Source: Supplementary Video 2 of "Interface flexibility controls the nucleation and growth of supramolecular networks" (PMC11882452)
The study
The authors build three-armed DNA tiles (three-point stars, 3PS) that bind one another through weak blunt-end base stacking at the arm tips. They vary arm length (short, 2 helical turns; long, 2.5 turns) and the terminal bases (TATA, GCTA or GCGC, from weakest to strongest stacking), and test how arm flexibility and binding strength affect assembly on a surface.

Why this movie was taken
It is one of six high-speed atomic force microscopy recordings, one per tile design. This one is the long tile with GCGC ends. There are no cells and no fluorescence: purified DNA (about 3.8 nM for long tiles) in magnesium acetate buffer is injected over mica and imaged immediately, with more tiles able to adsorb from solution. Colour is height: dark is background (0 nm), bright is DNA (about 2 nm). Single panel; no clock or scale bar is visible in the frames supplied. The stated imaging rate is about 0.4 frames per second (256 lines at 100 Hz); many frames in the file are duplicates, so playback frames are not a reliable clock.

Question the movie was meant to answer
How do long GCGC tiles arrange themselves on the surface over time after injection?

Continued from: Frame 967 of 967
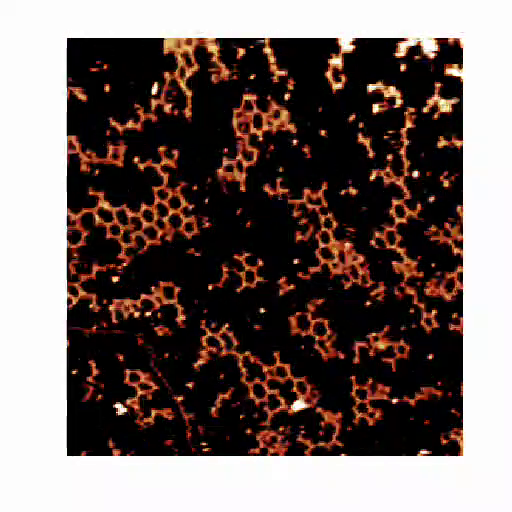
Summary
Magnesium holds the DNA tiles loosely on mica, where their GCGC arm ends stack reversibly. A tile with one engaged arm is easily lost, while a tile at a shared ring corner uses all three. At frame 1 most tiles are flickering single pieces or short open chains, covering about 2% of the surface. By frame 123 chains have closed into rings, including squares and five- or six-sided forms. Some isolated rings then stay closed for long periods (181–245), while others open and reclose. From about frame 323 rings share walls in small patches, but these also open and reclose: the left patch opens briefly near 375–381, unravels by 493, regains rings by 521–561, then opens again by 611. Larger patches recur at 643–739, and by 815 two broad networks coexist, with coverage levelling near 18–19%. The one right of centre divides by 871. The left network reaches roughly a dozen rings around 821–847, loosens, and after a field shift recovers about a dozen mostly six-sided cells, kept through 967. Probably, repeated bond breaking lets strained rings be replaced. In simulations of related tiles, weaker surface binding likewise leaves fewer trapped ring defects (PMC11533158). If each distinct image is one scan, the recording spans at least about 20 minutes, but duplicated frames and field jumps at 321–323 and 873–875 prevent exact timing.

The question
The movie answers this partly. Long GCGC tiles go from scattered pieces (frame 1) to chains and isolated rings (123–245), then to unequal fused rings (323–783), and finally to larger networks with honeycomb-like regions (821–967). Frames 829 and 957 show this best. The order is local: the final surface still has gaps, open chains and irregular rings, so no continuous lattice forms within the recording. The path is clearly reversible (493–611). Counted the same way, the short GCGC movie ends with about three times as many closed rings at only slightly higher coverage, whereas the long GCTA and long TATA movies end with numbers similar to this one. That suggests arm length matters more than end strength for ring closure here, but these are single recordings, and tile concentration and duration differ or are unknown. The movie cannot show whether order would keep spreading or give bond rates. Scan distortion, tip disturbance and drift also limit tracking.

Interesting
First, order is concentrated in one place. In the late frames the ring openings in the left patch are typically about one and a half times as large as those elsewhere, consistent with more six-sided cells there, while small rings remain common outside it. Across the field, openings do not simply grow with time: they are relatively large near 247–321, smallest near 523–611, and larger again by the end. This could mean many small, strained rings form as DNA accumulates and are later corrected. I am moderately sure of the pattern and less sure of the cause. Counting the sides of each ring would test it, here and in the short-arm movies.

Second, lifetimes vary widely among similar structures: two isolated rings stay closed in all 33 images checked from 181 to 245, while a ring on a nearby chain repeatedly opens and recloses. Local mica binding could contribute, as could pulling by the attached chain; a faint curved line at lower left from about 445 may be a surface step. Confidence is low. Mapping lifetimes by position, at different magnesium levels and tip forces, would test it.

Third, networks grow by more than one route. At left between 739 and 783, branches close into rings and a neighbouring column links in; near 915–923 a separate cluster rejoins the core. Confidence is moderate that ready-made pieces merge, but single tiles may fill gaps unseen. Faster imaging, or washing away free tiles mid-run, would separate the routes.

